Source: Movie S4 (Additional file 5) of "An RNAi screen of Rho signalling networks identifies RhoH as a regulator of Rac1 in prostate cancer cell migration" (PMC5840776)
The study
The authors use siRNA to deplete Rho GTPases and their partners in PC3 human prostate cancer cells and test what this does to cell migration. One protein followed up in detail is RhoH, an atypical Rho GTPase; they ask whether its depletion affects the related GTPase Rac1.

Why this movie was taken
It is the control (non-targeting siControl siRNA) for comparison with RhoH-depleted cells. A PC3 cell on a Matrigel-coated coverslip, in medium with 1% serum at 37 °C, expresses a two-part FRET biosensor: CyPet-Rac1 and the Rac-binding domain of PAK1 fused to YPet. Active Rac1 binds this domain, so FRET rises. The single panel shows biosensor signal in false colour; no colour key is given, but warm colours (yellow to red) presumably mean higher Rac1 activity and blue lower. Wide-field epifluorescence, one frame every 10 s for 10 min (61 frames). Scale bar 10 µm.

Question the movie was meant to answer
How is Rac1 activity distributed in a control cell over time, and does it bear any relation to movement of the cell edge?

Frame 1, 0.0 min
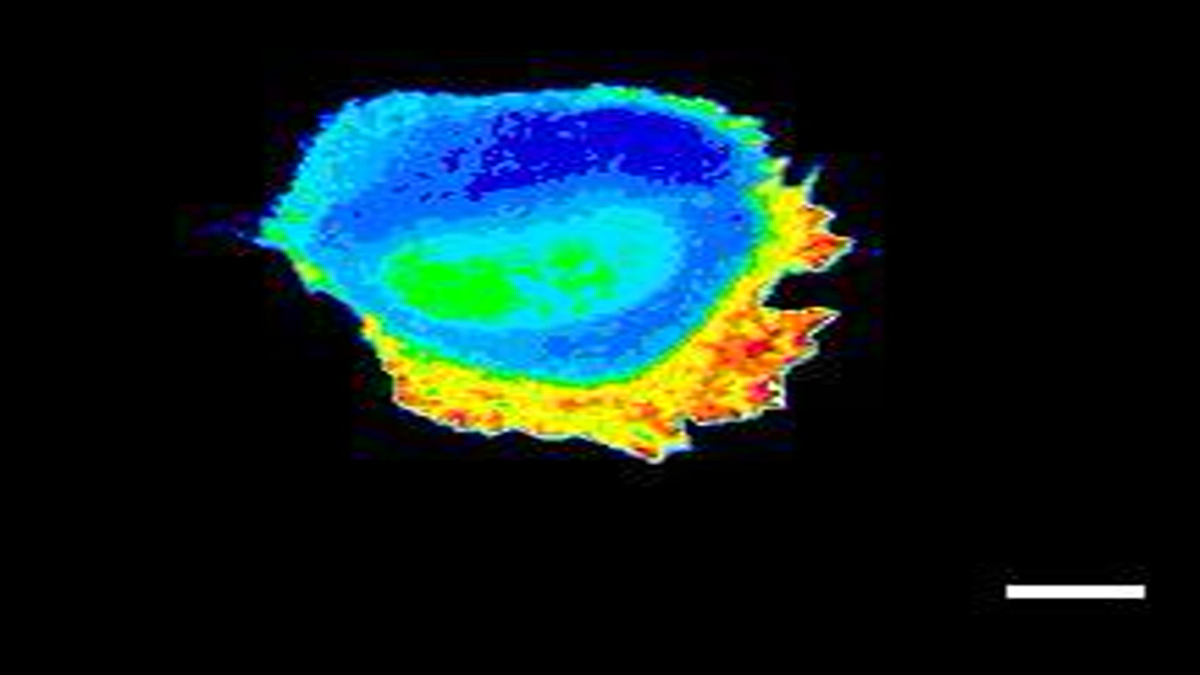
This PC3 cell is already polarised in its Rac1 activity, with the highest FRET in a thin, ragged skirt of cytoplasm, probably lamella, wrapping just over one side. Rac1 works as a membrane switch: GEFs load it with GTP, GAPs turn it off, and RhoGDI holds the inactive form in the cytosol. In other migrating cells, active Rac1 drives the WAVE complex and Arp2/3 to build branched actin that pushes the edge outward, and it also acts on PAK. Here the PAK1 domain reports GTP-loaded Rac1 by binding it.

FRET falls steeply where the skirt meets the cell body and is lowest in the cytoplasm nearer the opposite edge, which has only a narrow, modestly raised rim. Within the skirt the signal is patchy, peaking in pointed lobes either side of a deep notch. The intermediate oval in the body is probably the nucleus. Its signal need not mean active Rac1, because the ratio in a two-chain sensor also depends on how much of each chain is present, a caution that applies to the thin margin too.

One frame cannot show whether the lobes are extending or are left behind by retraction. The coming frames can test whether Rac1 activity tracks edge movement in this control cell.

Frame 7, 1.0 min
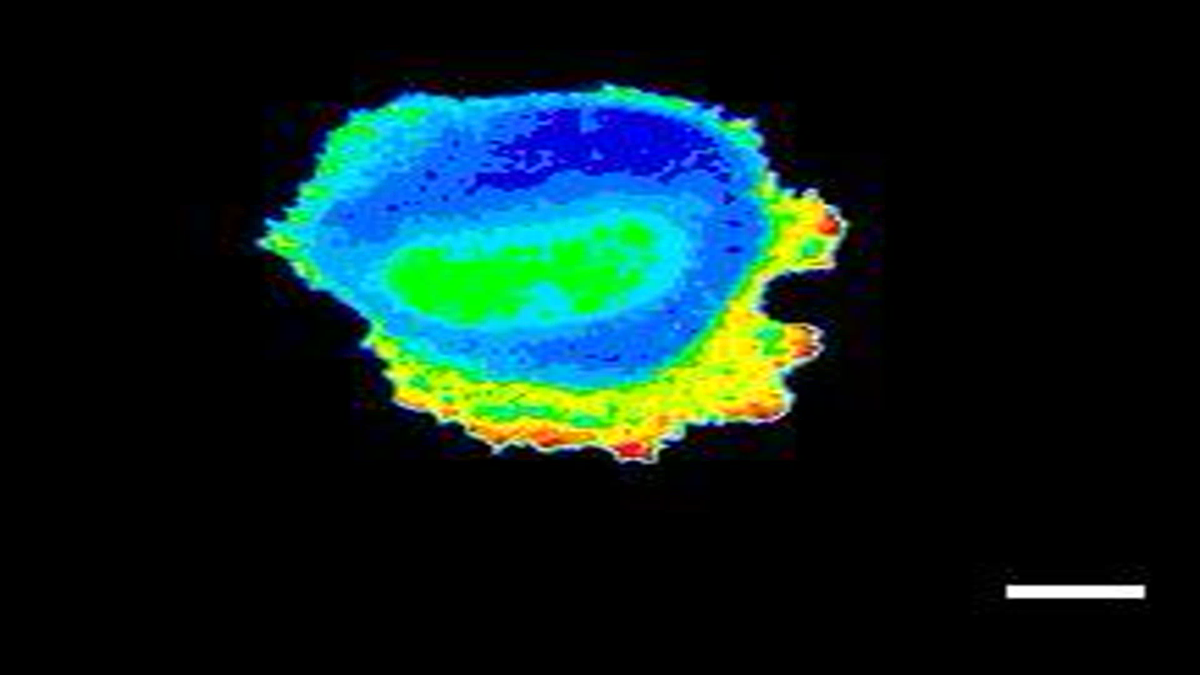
The cell is drawing its Rac1 activity toward the outermost rim of the skirt. In the first 10 s FRET drops in skirt, nucleus and opposite margin alike, so this step looks more like early bleaching than local inactivation. The skirt's interior then stays lower, and from about 0.5 min a narrow high band builds along the lower margin, with hot spots at the lobe tips. GAPs may be keeping Rac1 off behind the edge while GEFs load it at the membrane.

Edge movement is mixed. The lower margin advances 1-2 µm from about 0.6 min, just as the band forms, as Rac1-driven actin assembly would predict (distances allow for the frames being stretched along one axis). The lobe below the notch instead pulls back by 1-2 µm and rounds off, widening the notch, yet its rim keeps high FRET. So high Rac1 activity does not by itself guarantee protrusion here; contraction or weak adhesion could override it.

The nucleus and the lateral part of the opposite margin recover and rise modestly, perhaps through sensor redistribution, while that part of the margin starts to draw in.

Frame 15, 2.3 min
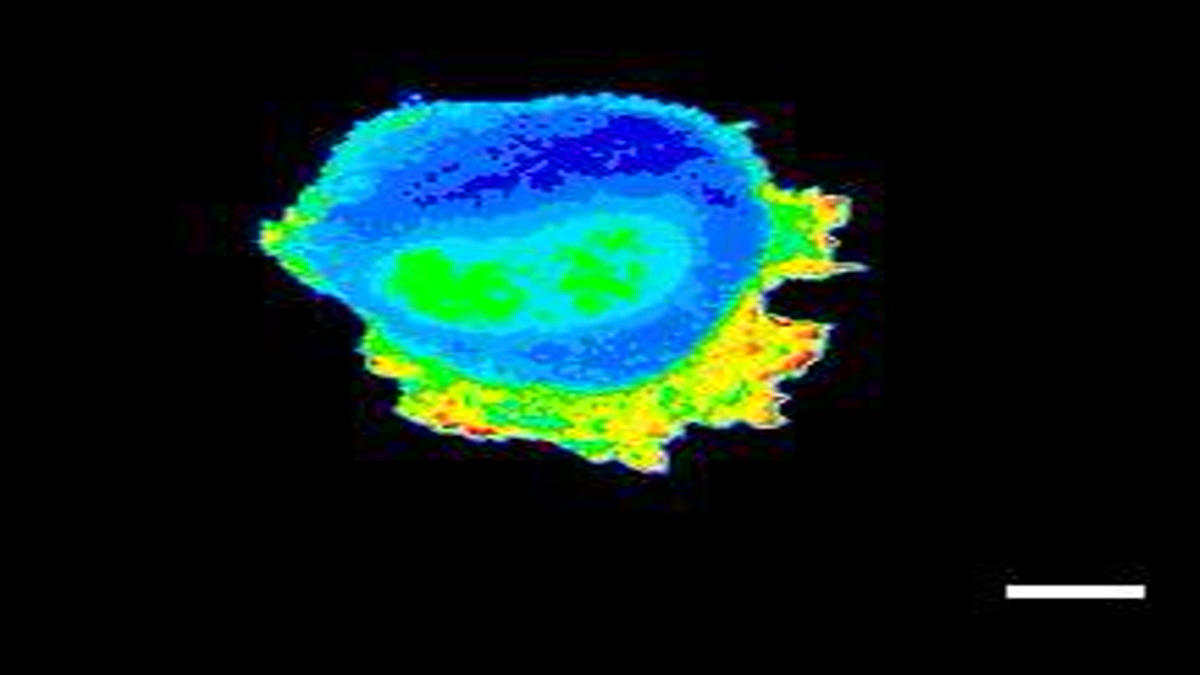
The cell is breaking its continuous Rac1 band into short-lived local patches, each lasting about a minute. The lowest lobe pushes out by 1-2 µm, mostly before 1.5 min, while its tip is hot; it then stalls and its FRET fades by 2.2 min. GAPs may be ending each burst, with membrane tension or adhesion resisting further advance. The neighbouring lower margin loses its band first and then, from about 1.8 min, flattens and draws back by up to 1 µm.

The lobe below the notch, which had been rounding off, regrows to a point from about 1.5 min, and high FRET then lines its outer edge. Its signal stayed high through the pullback, so Rac1 may have primed this recovery, though timing alone cannot prove it.

Above the notch, FRET drops inside the lobe, yet by 2.2 min one corner sends out a thin spike beyond any earlier edge: probably a filopodium rather than a retraction fibre. Cdc42 or formins could drive it.

Across the cell, the pointed lateral tip brightens until about 1.8-2.2 min, a second small site of raised Rac1 activity, without extending. The rest of the opposite margin stays low and draws in by about 0.6 µm.

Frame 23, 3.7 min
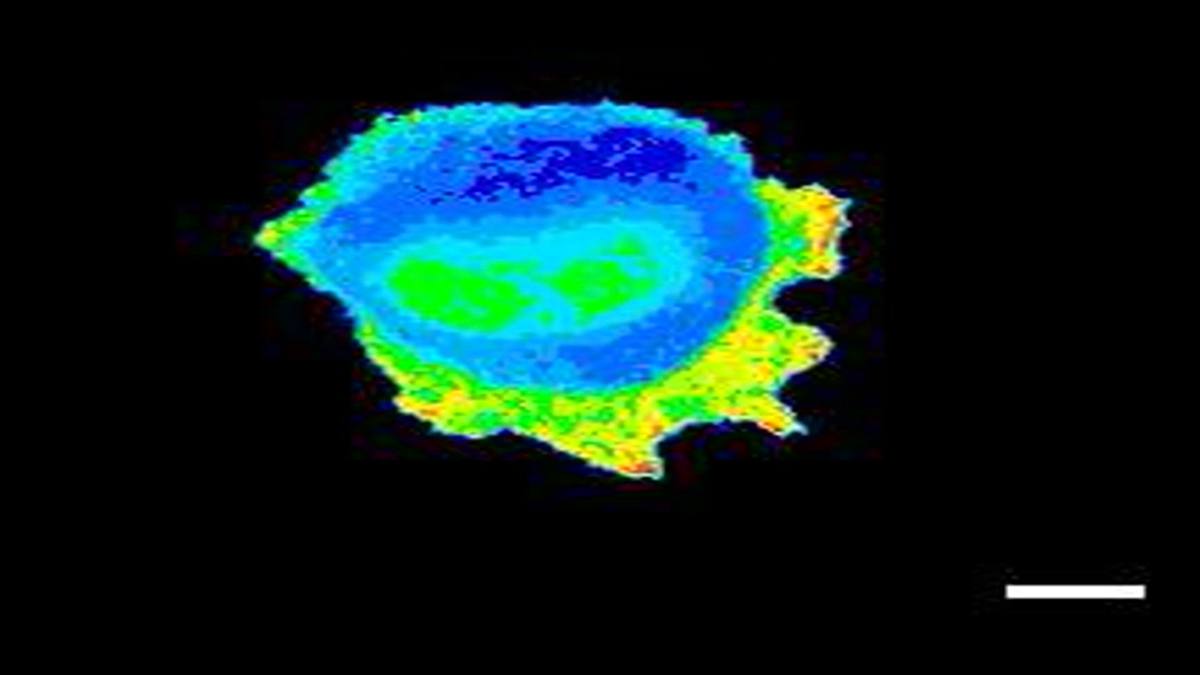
The cell is moving its Rac1 activity to new sites while the skirt's edge scallops. Above the notch, the thin spike withdraws between 2.8 and 3.2 min, fitting a short-lived filopodium. FRET then rises at its base and by 3.5 min lines the lobe's blunt outer edge, which fills in by less than 1 µm. Rac1 may be switching this edge from spike to sheet by favouring branched actin, though the order alone cannot show it.

Below the notch, the lobe loses its marginal band and rounds off. The neighbouring spur lengthens by 1-2 µm, hottest near 2.8-3.0 min and cooler by the end.

The lowest lobe's tip rekindles from about 3.0 min yet barely advances, so again high Rac1 does not ensure protrusion. The edge between these points draws back into smooth arcs, probably because contraction or membrane tension pulls against adhesions holding the tips.

The low-FRET opposite margin draws in smoothly by about 1 µm, bringing its total to nearly 2 µm. This steady inward creep, unlike the skirt's back-and-forth, is how a retracting rear would behave.

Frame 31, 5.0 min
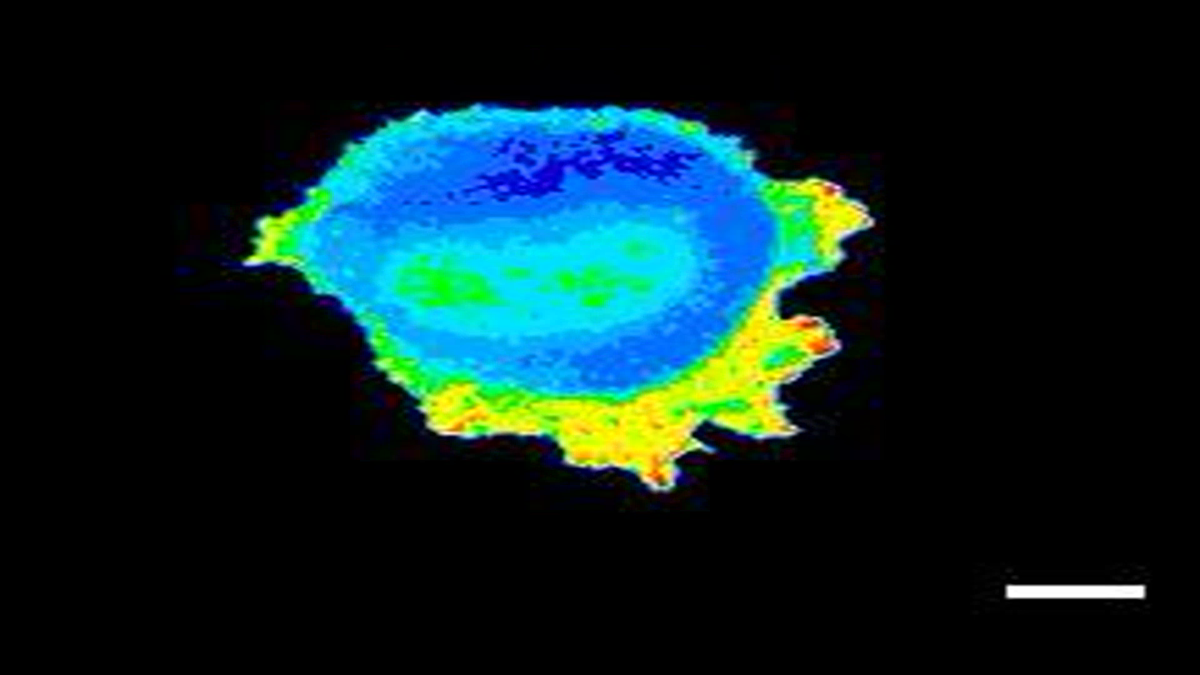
The cell is raising Rac1 activity across the lower skirt, gradually from about 3.8 to 4.8 min, while FRET in the nucleus slips lower. The opposite trends argue against uniform drift or bleaching. More GEF activity in the skirt is one possibility, though thinning or sensor redistribution could also contribute.

The strongest protrusion is at the lowest lobe. Its tip intensifies to a peak near 4.2-4.3 min and advances about 2 µm, so its earlier stall may have been a delay. Its flank facing the spur warms from 3.8 min and pushes out 2-3 µm from 4.2 min with a small spike; here FRET rises before the edge moves, as expected if Rac1 starts the protrusion. Above the notch, the lobe sends out one corner, then fills in as a wedge 1-2 µm farther out, with active Rac1 kept at the rim while FRET drops at the base. The neighbouring spur sharpens while hot at 4.2 min, then shortens and cools.

The skirt's lateral corner, farthest from the notch, retracts 1-2 µm, mostly while its FRET is low, though it still recedes as FRET recovers after 4.5 min. The lobe below the notch gains a hot tip with little net advance. Across the cell, the pointed lateral tip reaches high FRET by 4.8 min, broadens and extends about 1 µm.

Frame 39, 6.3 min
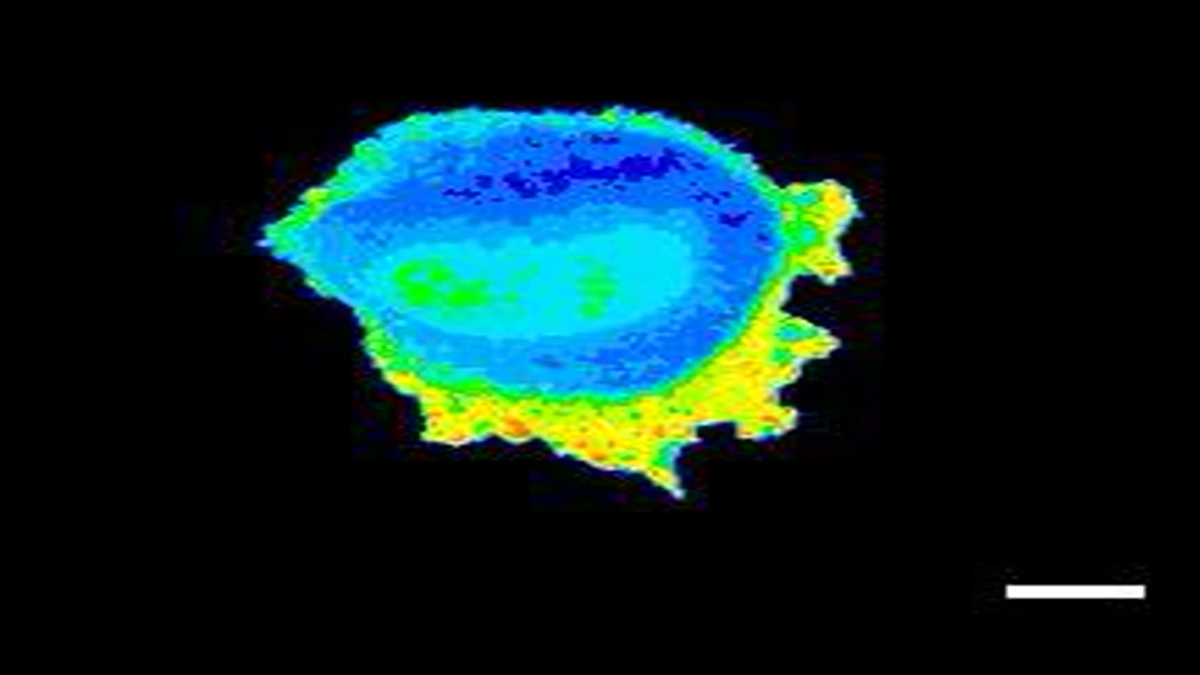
The cell is withdrawing its cooler protrusions while keeping Rac1 active along the lower skirt, so FRET and edge movement now agree better than before. The lateral tip across the cell loses its high FRET and pulls back about 1 µm, undoing its recent extension. In the lowest lobe, the hot spot shifts from tip to base by 5.5 min and then disperses. The flank facing the spur stays hot and bulges until about 5.7 min, then cools as it retracts 2-3 µm by 6.3 min. This leaves a tapered point whose thin end reaches about 1 µm farther out. Contraction beside an adhesion could carve the taper, but the added reach suggests some local actin growth, perhaps filopodial.

Above the notch, the wedge's outer edge cools and recedes about 1 µm while a new corner, with raised FRET, grows toward the notch. The spur regains FRET at its base and broadens, fitting branched-actin infill.

The lobe below the notch remains an exception: its tip stays hot until about 5.8 min without advancing, then cools and narrows. Rac1 activity may support or hold an edge there without pushing it.

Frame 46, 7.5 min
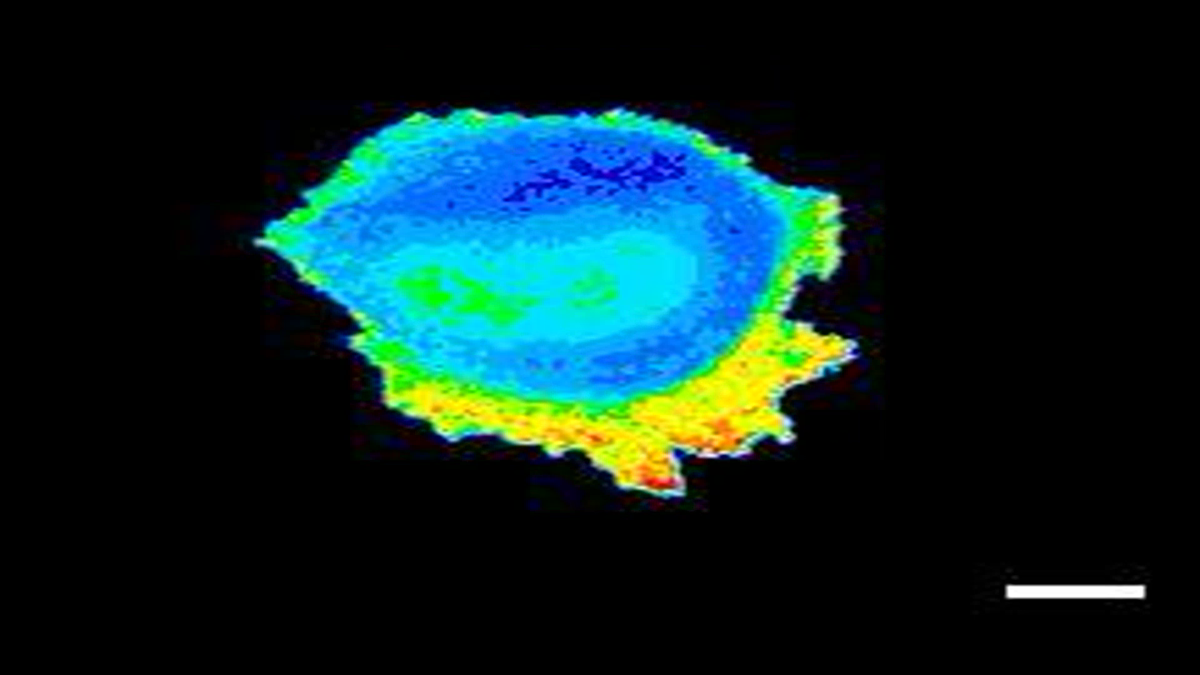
The cell is now pushing out mainly where Rac1 activity is strongest. The recess between the lowest lobe and the spur fills outward by about 2 µm on average and up to 4 µm at its deepest, lined by raised FRET from about 6.8 min as the advance begins, as expected if Rac1-driven branched actin builds a sheet across it. The lobe below the notch lights up at its tip from 6.7 min, then advances 1-2 µm, fastest when FRET peaks at 7.2-7.3 min, and cools at the end. This time a small rise precedes the extension, consistent with Rac1 driving it.

The lowest lobe's tip becomes the hottest site by 7.5 min, yet it blunts without advancing. The fixed tip suggests an anchoring adhesion, with membrane tension perhaps limiting protrusion.

Above the notch, the lobe cools and draws back about 1 µm, losing its new corner. The skirt's lateral flank bulges about 2 µm by 7.0 min as its rim FRET rises to match the filling recess, with hot patches just behind, then begins to recede as the rim cools. Both fit a local link between Rac1 activity and edge movement.

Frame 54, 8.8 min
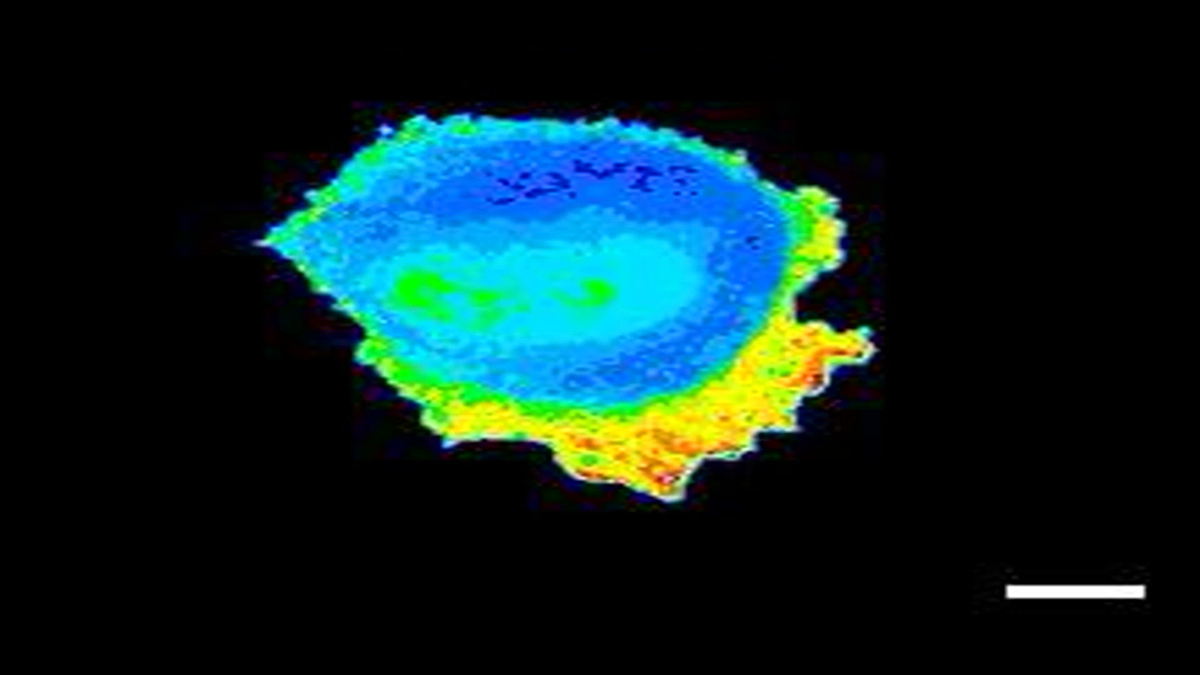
The cell is spreading its high-Rac1 front around two points, while cooler edges give way. Below the notch, the lobe's flank fills toward the spur by 1-2 µm, mostly between 7.8 and 8.3 min, and its rim FRET climbs over the same frames to a peak at 8.0-8.2 min. Activity and advance rise together, so Rac1 may be driving this sheet, or feedback from fresh membrane and adhesions may be recruiting GEFs; 10 s frames cannot separate them. At the lobe's tip FRET also intensifies as the tip extends 1-2 µm between 8.0 and 8.3 min, then the tip stalls as the signal shifts back along its flank.

The lowest lobe widens by 2-3 µm along its far flank by about 8.0 min, with FRET already high there but not rising, while its tip stays nearly fixed, again suggesting an anchor. A hot spot between it and the spur at 7.7 min vanishes by 8.0 min without clear advance.

The skirt's lateral flank loses its recent bulge, drawing back up to 2 µm as its FRET falls, so that protrusion was not sustained. Above the notch, the lobe rounds off as FRET rises late. The opposite margin draws in by about another 0.7 µm.

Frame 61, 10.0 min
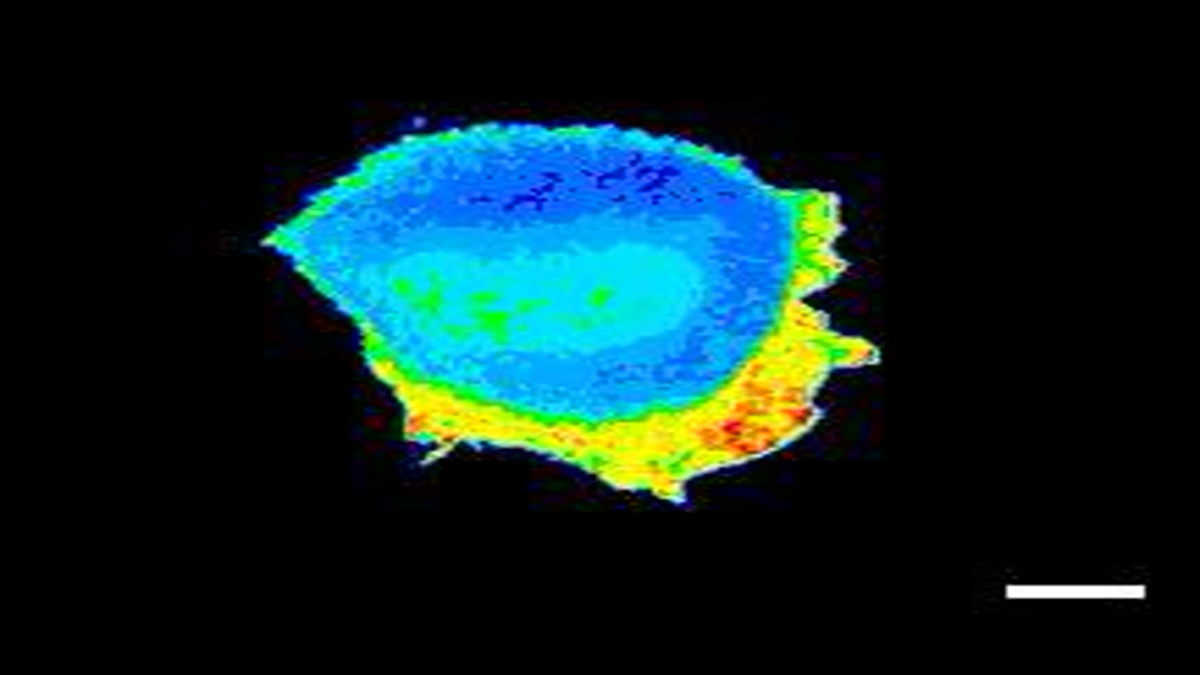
The cell ends the movie still polarised, advancing its high-Rac1 skirt in places while the low-FRET opposite margin draws in by nearly 1 µm. The clearest advance lies between the lowest lobe and the spur. High FRET is present along this edge from the start and strengthens by 9.3 min, while the scalloped margin pushes out steadily by 2-3 µm into a smooth arc by 10.0 min, with the hottest patch just behind it. This fits Rac1-driven branched actin filling in a sheet. The lowest lobe's tip cools and barely moves, further supporting an anchor.

The lobe below the notch loses its flanks after about 9.2 min, leaving a narrow finger whose tip stays put, so contraction is probably drawing in the edge around an adhesion. Above the notch, a corner grows toward it and FRET rises there around 9.7 min.

The lateral flank re-extends 1-2 µm, mainly after 9.5 min and about half a minute after its FRET recovered, beside a thin spike that could be a filopodium or retraction fibre. Overall, Rac1 activity marks the protrusive side but predicts local protrusion only imperfectly.

